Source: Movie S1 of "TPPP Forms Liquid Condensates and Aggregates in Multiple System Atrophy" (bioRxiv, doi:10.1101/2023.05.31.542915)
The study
The authors examine the physical behaviour of TPPP, a microtubule-associated protein found at Golgi outposts in oligodendrocytes, using purified proteins, cultured rat oligodendrocytes and human brain tissue.

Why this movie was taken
It is a cell-free assay with purified proteins; there are no cells in the field. The authors had previously tested TPPP attached to beads; here it is free in solution. The matching figure panel (Fig. 2H) used 2 µM unlabelled human TPPP, 10 µM bovine brain tubulin partly labelled with Atto-633, 10% PEG 8000 as crowding agent, and 1 mM GTP, imaged by TIRF microscopy, which lights only a thin layer near the glass. The single greyscale panel is most likely the tubulin channel, so brightness reports labelled tubulin; TPPP itself is not seen. These conditions are inferred from the figure that cites the movie. There are 25 frames; no clock or scale bar is visible, and the frame interval is not stated.

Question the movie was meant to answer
How does the distribution of labelled tubulin change over time, if at all, when it is mixed with TPPP and GTP?

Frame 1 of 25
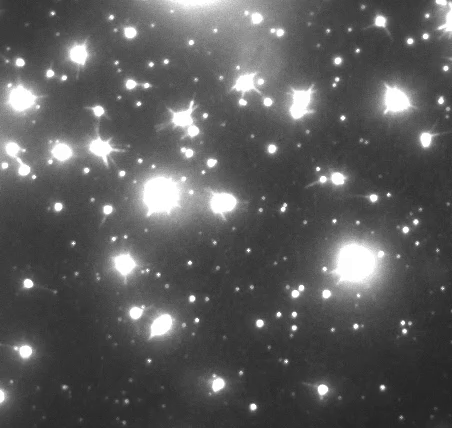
Tubulin has already gathered from solution into dense, mostly rounded bodies, and some of them have begun to grow filaments. The system is purified αβ-tubulin, TPPP and GTP, crowded by PEG. GTP-bound tubulin dimers add end to end into microtubules, but starting a new one is slow because a small nucleus must form first, and 10 µM tubulin alone usually nucleates poorly. In oligodendrocytes, TPPP at Golgi outposts is thought to help microtubules start away from the centrosome. The experiment asks whether free TPPP, with no bead to hold it, can gather tubulin and organize its assembly.

Labelled tubulin is concentrated in bodies ranging from tiny puncta to large, saturated ones, above a dimmer background that probably includes unassembled dimers. Their round outlines fit liquid-like condensates, probably containing TPPP, although TPPP is unseen and one frame cannot show fluidity; PEG could also promote clustering. Several mid-sized bodies carry short, straight spikes in several directions, like small asters, and a few smaller ones have a single faint fibre. These are probably microtubules or thin bundles, so polymerization was likely under way before filming began. Most small puncta lack visible filaments, so they may be at an earlier stage or too poor in tubulin to nucleate.

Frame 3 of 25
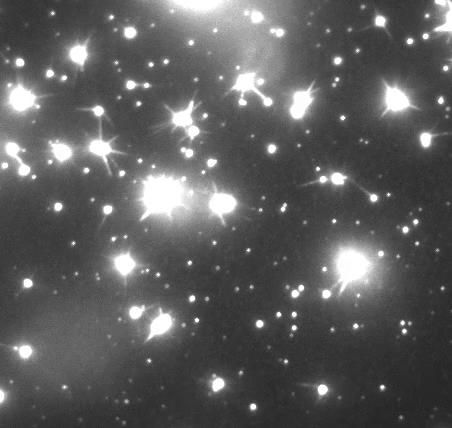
Tubulin is now adding onto filaments rooted in the dense bodies, turning more of them into asters. The large central body has gone from a mostly smooth outline to a fringe of spikes, and spikes on several mid-sized bodies have lengthened or multiplied. The bodies probably supply concentrated tubulin that lowers the nucleation barrier, with GTP-tubulin then extending the microtubules; brighter spikes may be bundles.

A fibre now bridges a lone small body and a row of three bodies, and the link was made mainly by swinging. The lone body already carried this fibre, pointing below the row, and between frames 2 and 3 it turned by nearly 50° about its base until it touched. Stiff filaments can therefore find neighbours by thermal pivoting, without growing straight at them. Another bridge has brightened.

An out-of-focus body drifts in solution across the lower left, and its glow now veils a faint fibre on an isolated small body there, so that fibre's dimming need not mean depolymerization. The largest body's saturated core looks smaller as its spikes extend, perhaps because tubulin is moving into filaments, but rolling or a height change could look the same. Most small puncta stay in place without filaments or clear fusion, so liquid behaviour remains unproven.

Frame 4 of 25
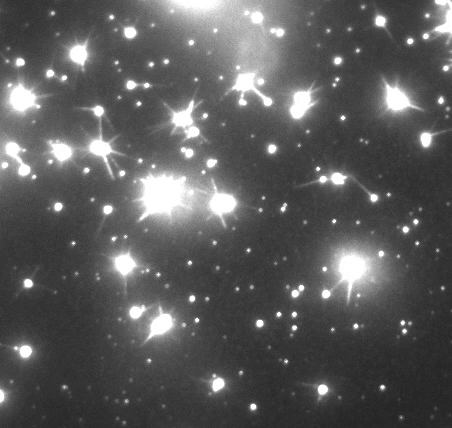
Existing asters lengthen, and an isolated small body at the left now shows three faint fibres. One of them, reaching a nearby punctum, was already there in the first frames and is visible again because the drifting glow has moved off. The one pointing up and toward the field's centre has truly lengthened. Even a modest tubulin store can therefore support several filaments, each probably one or a few microtubules judging by its dimness. Fibres on other bodies have also extended outward, as expected if GTP-tubulin is adding at the free ends.

One large body has shifted slightly, its thick spike has lengthened and swung, and a fainter fibre now joins it clearly to a small neighbour. The spike swung from its base and stayed straight, so the body probably rolled, carrying a stiff bundle; the neighbour hardly moved, so there is no sign of pulling. Its core looks smaller, but rolling or lifting from the glass could explain that as well as tubulin loss. The diffuse glow has moved on toward the middle of the field and dimmed, as a floating body would; this should not be read as depletion of free tubulin.

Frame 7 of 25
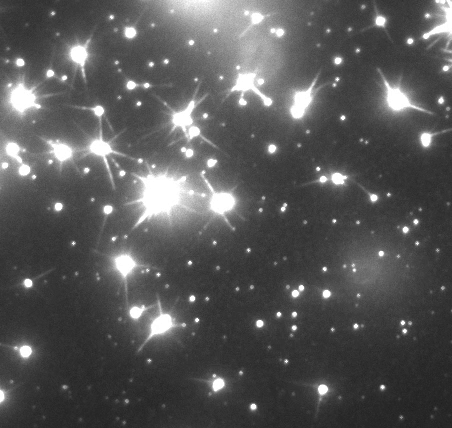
Asters anchored at the glass keep polymerizing tubulin, while one large aster has probably come off the surface. Between frames 6 and 7 its saturated core, thick spike and bridge vanished together, leaving a broad, blurred glow and three small puncta its glare had probably hidden. Dissolution or microtubule catastrophe would be expected to leave remnants or shorten filaments from their ends; instead the spike was still lengthening just before the loss. The core had also been creeping in one direction for several frames, and the new glow is already displaced sideways. Lifting out of the thin illuminated layer fits better, and makes lifting the likelier reason for this core's earlier shrinkage. The bridged neighbour stayed put, so that link was too weak to hold the aster or drag the neighbour along.

Elsewhere, filaments lengthened gradually around the central body and its nearest large neighbour, and a rounded body farther away gained a clear downward fibre. Dimers are probably still adding at free ends, from condensate or solution. Most filament-free puncta remain unchanged, so body size or tubulin content may influence nucleation. One exception is the faint punctum beside the isolated left body: it leaves its place and moves toward that body, so some small condensates are only loosely held.

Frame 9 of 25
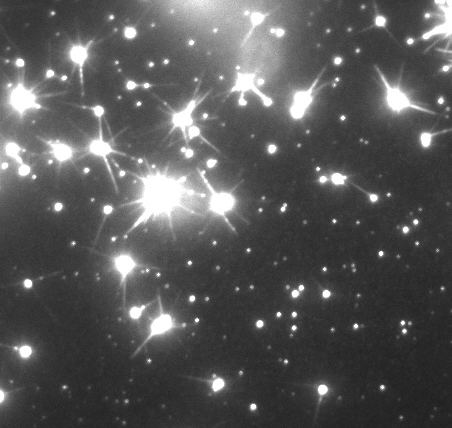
The detached aster has now left the observation layer altogether, while asters still on the glass keep extending microtubules. Its dim, blurred glow moves sideways to the edge of the field in one frame and is then absent, with no filament fragments left behind. The blurred body that crossed the lower field in the first frames moved toward the same side, so the freed aster was probably carried off as one unit by solution flow. The small puncta beneath it stayed in place, and their dimming mostly reflects loss of that glow rather than loss of tubulin. The small body it had been bridged to now shows a very faint fibre of its own, pointing away from the lost aster.

Among the anchored asters, the downward fibre on the upper-left body lengthens over both steps, as do spikes on the central body and its large neighbours. Tips advance outward while the bases stay put, which fits continued dimer addition at the free ends. The isolated small body at the left also has a longer fibre, and the punctum that had approached it now lies on this fibre, perhaps captured by it. One faint side fibre near a bridged pair has become hard to see; shrinkage or tilting away from the glass are both possible. Most puncta still lack filaments and do not fuse, so growth continues mainly from sites that have already nucleated.

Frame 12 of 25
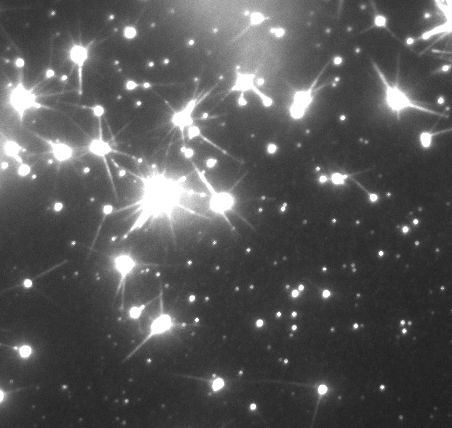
Microtubules are still extending from the anchored asters, now far enough for separate asters to start linking. Fibres lengthen from the bodies around the central aster and from the large body at upper right, while the bases stay in place. Near the bottom, a faint fibre now spans most or all of the gap between two bodies. It is brightest next to the right-hand body, which has carried a fibre pointing this way since the start, so most of the link probably grew from there.

Not every fibre is growing. The upper-left body's downward fibre has almost stopped lengthening and mainly wavers at its tip. It looks brighter, perhaps because it lies closer to the glass or has gained parallel microtubules. The isolated small body's fibre pivots from its base and stays straight, as expected for a stiff microtubule or thin bundle driven by thermal motion, although growth also adds to its reach. The punctum that lay on this fibre is gone, either absorbed into the body or released into solution.

Most small puncta neither sprout filaments nor fuse, so assembly still favours established nucleation sites.

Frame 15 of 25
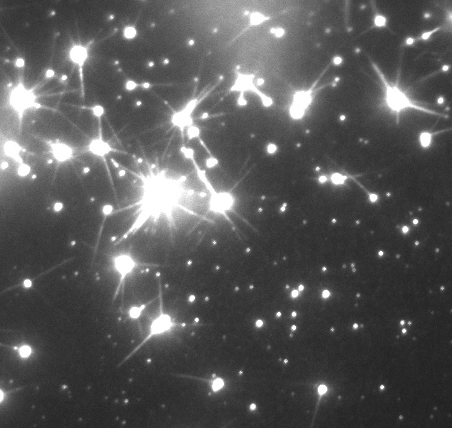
The asters keep lengthening, and their moving fibres make new contacts. The small body just above and right of the central aster has a fibre that swings from its base in steps until its tip touches a neighbouring body. That neighbour hardly moves, so thermal swinging explains the contact better than growth or pulling. The thick spike on the central aster's large neighbour also forms a clearer continuous bridge to a small body, running through a punctum that sat in its path from the start.

Fibres on this neighbour, the lower aster and the isolated left body reach farther, consistent with GTP-tubulin addition at free ends. The upper-left body's downward fibre also gains a little length, so its earlier stall was probably a pause.

Contacts can also be lost. The faint fibre between the two bottom bodies fades almost from view, through depolymerization or tilting out of the illuminated layer. A second large aster, at the upper-right corner, goes out of focus between frames 12 and 13. Small bodies and a few dim, wavering fibres stay behind, and a blurred glow lingers at the edge. It therefore probably detached like the first one, although drifting partly out of the field could add to the loss.

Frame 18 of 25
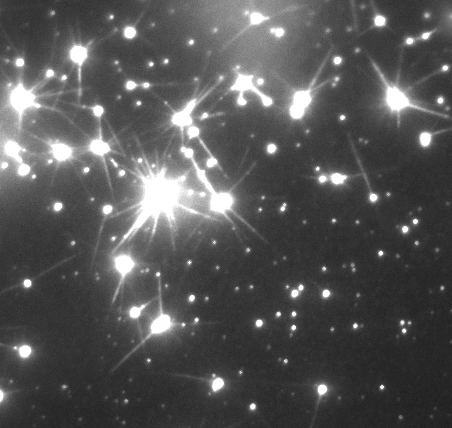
The microtubule network keeps growing while some of its links come undone, so many contacts are touches rather than firm attachments. To the right of the central aster, the fibre joining a small body to a row of three bodies swings away over frames 16 and 17, pivoting on the lone body by about 20° and then pointing into open solution. The fibre is rooted in the lone body and had only lain across the trio. A fibre from a paired body near the top also swings off its neighbour in the last step. Neither set of bodies moves, so thermal pivoting fits better than pulling, and no motors were listed.

Growth continues at free ends: fibres on the central aster, its large neighbour and the lower aster reach farther, and the fibre that earlier swung onto a neighbour now appears to extend past it. The small body once bridged to the first lost aster shows its own faint fibre clearly at frame 17, after glimpses at frames 10 and 13, and then weakly again. This fibre comes and goes from a fixed base, as expected for one tilting into and out of the illuminated layer rather than a late nucleation. Most other small puncta remain bare.

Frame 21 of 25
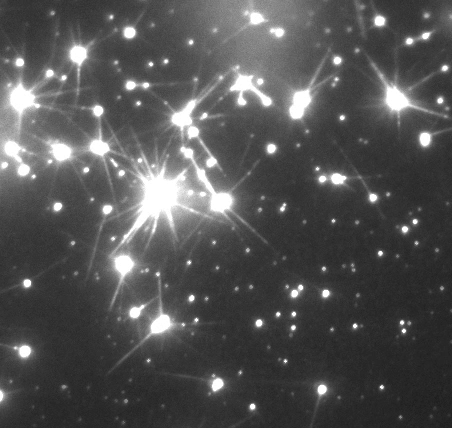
Free microtubule ends keep gaining tubulin, so the asters are spreading into their neighbours' space faster than new asters form. The aster just above the central one sends its long fibres past a punctum to another at the edge of the branched body, lengthening over successive frames. The central aster's upper fringe, the lower-right fibre of its large neighbour and the leftward fibre of a bottom body also reach farther while their bases stay put. Any tubulin depletion has therefore not yet stopped growth.

The large neighbour's upper-right fibre has almost reached a round, bare body. A bead on its shaft brightens while staying in place, where no punctum lay at the start. Condensate may be collecting on the microtubules, or the bead may be a captured punctum that is settling closer to the glass.

The lone body's fibre, which had swung off the row of three, now pivots partway back toward it. That reversal supports thermal motion over directed pulling. A very faint fibre on its opposite side turns with it, so one filament may pass through the body, or the body may rotate with both. The isolated left body's fibre dims along much of its length, so it probably tilted out of the illuminated layer rather than shortened.

Most puncta remain bare and separate.

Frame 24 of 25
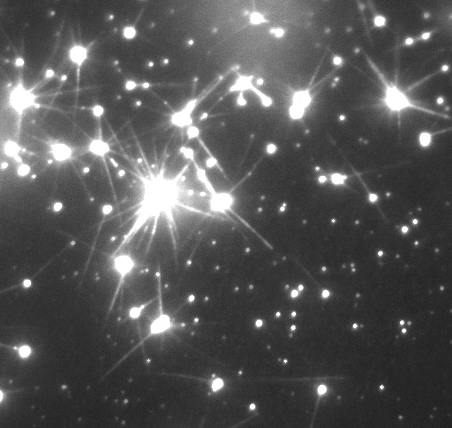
Growing microtubules complete a new bridge, while others swing or tilt into the illuminated layer. The upper-right fibre of the central aster's large neighbour now joins it continuously to the round, previously bare body, and the bead on its shaft stays in place and brightens further.

On the same neighbour, the longer lower-right fibre becomes much brighter along its length while the steeper one beside it fades. The two keep clearly separate angles throughout, so they do not merge; the bright one may have gained parallel microtubules or settled closer to the glass, and the other probably tilted away. TPPP is known to bundle microtubules (PMC4542545), but bundling is not shown here. Beyond the bright fibre's tip, the distant small body's own fibre reappears at frame 23. It had come and gone from that base before, so the near-continuous line is probably two fibres pointing at each other.

Between the bottom bodies, a straight fibre brightens over about two frames. It passes beside the right-hand body and continues beyond it, on a different line from the fibre that faded around frame 15, so it cannot tell us how that one was lost. The isolated left body's fibre can again be followed farther out, at a new angle.

The opposite-side fibre of the lone body becomes clearer and longer. Most puncta remain bare and do not fuse.

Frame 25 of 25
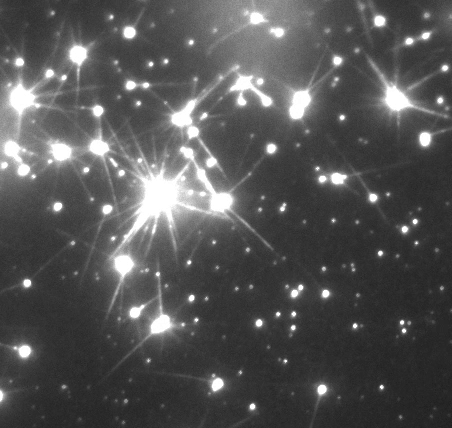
Thermal motion is now moving whole microtubules in and out of the illuminated layer faster than growth changes them. The straight fibre that ran past the right-hand bottom body, bright one frame ago, is gone in one frame, and the distant small body's faint fibre has dimmed. Long fibres lost this abruptly have more likely tilted away from the glass than depolymerized. Conversely, the long, faint fibre of a body near the top, which was visible for many frames and dimmed sharply at frame 24, is clear again along the same line. A loss and return of a whole fibre over two frames shows such tilting directly. The bright lower-right fibre of the central aster's large neighbour persists, as does the bridge to the formerly bare body.

Over the whole movie, tubulin has gone from dense bodies with short spikes to overlapping asters, with filaments extending mainly from bodies that nucleated early, while most small puncta stay bare. This fits condensates acting as microtubule-organizing sites, probably through TPPP, but TPPP is unseen and no PEG-only control is shown, so its share remains inferred.

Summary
Tubulin, probably with unseen TPPP and crowding by PEG, forms dense bodies that act as local microtubule-organizing sites. The bodies probably concentrate dimers enough to overcome slow nucleation, and GTP-tubulin then extends filaments outward. At frame 1 the bodies already exist and several carry short spikes, so both gathering and assembly began before filming. By frames 3–7 the large central body becomes a spiky aster and some smaller bodies show longer fibres. From frames 7 to 21 many free ends advance while bases stay put, and neighbouring asters overlap. One well-isolated fibre on the lower aster grows steadily until about frame 20, its reach more than tripling, while others level off by frames 11–17. Thermal motion swings stiff fibres into contact and away again from the start (frames 2–3, 12–21), and tilts others in and out of the illuminated layer. One large aster lifts off the glass between frames 6 and 7 and drifts away by frame 9; another at the upper-right corner goes between frames 12 and 13. Most small puncta never show filaments. Rates are unknown because the frame interval is not stated.

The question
Labelled tubulin shifts from compact bodies with short spikes to overlapping radial arrays of filaments. Frames 1, 7, 12 and 21 show this most clearly; between frames 21 and 25 growth is modest and fibre motion dominates. The redistribution is clear, but the movie answers the broader question only partly. The first gathering of tubulin into bodies predates frame 1. Saturated cores prevent measuring whether tubulin moves from body to filament, and fibres leaving the thin illuminated layer can mimic loss. In other work TPPP stimulated assembly and bundling where tubulin alone made only a few microtubules (PMC4542545). Here, with TPPP unseen and no control lacking TPPP or GTP, the movie cannot show how much either contributes.

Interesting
1. Large and mid-sized bodies grow many fibres, while most small puncta stay bare through frame 25. Nucleation may need a threshold volume or tubulin content, or composition may differ. With another crosslinker, MAP65, the number of aster projections scales with droplet size (PMC10367440). The pattern is clear, its cause uncertain. Test: label TPPP and relate nucleation to body size and both protein concentrations.

2. Touching bodies, such as the two-lobed pair right of the branched body, keep separate lobes throughout. The material may be gel-like, or internal microtubules may block fusion. Moderately sure; surface attachment could also explain it. Test: photobleaching and optical-tweezer fusion, with and without GTP or nocodazole.

3. The branched body has necks to two neighbours from frame 1; one thickens by frame 2, and both then persist. Separately, a bead forms on a fibre of the central aster's large neighbour around frame 14, where no punctum lay at the start, and brightens in place to frame 25. Condensate may be wetting or collecting on microtubule bundles. Low confidence, since captured puncta or bundles settling nearer the glass could look alike. Test: two-colour imaging of TPPP and tubulin, plus electron microscopy.

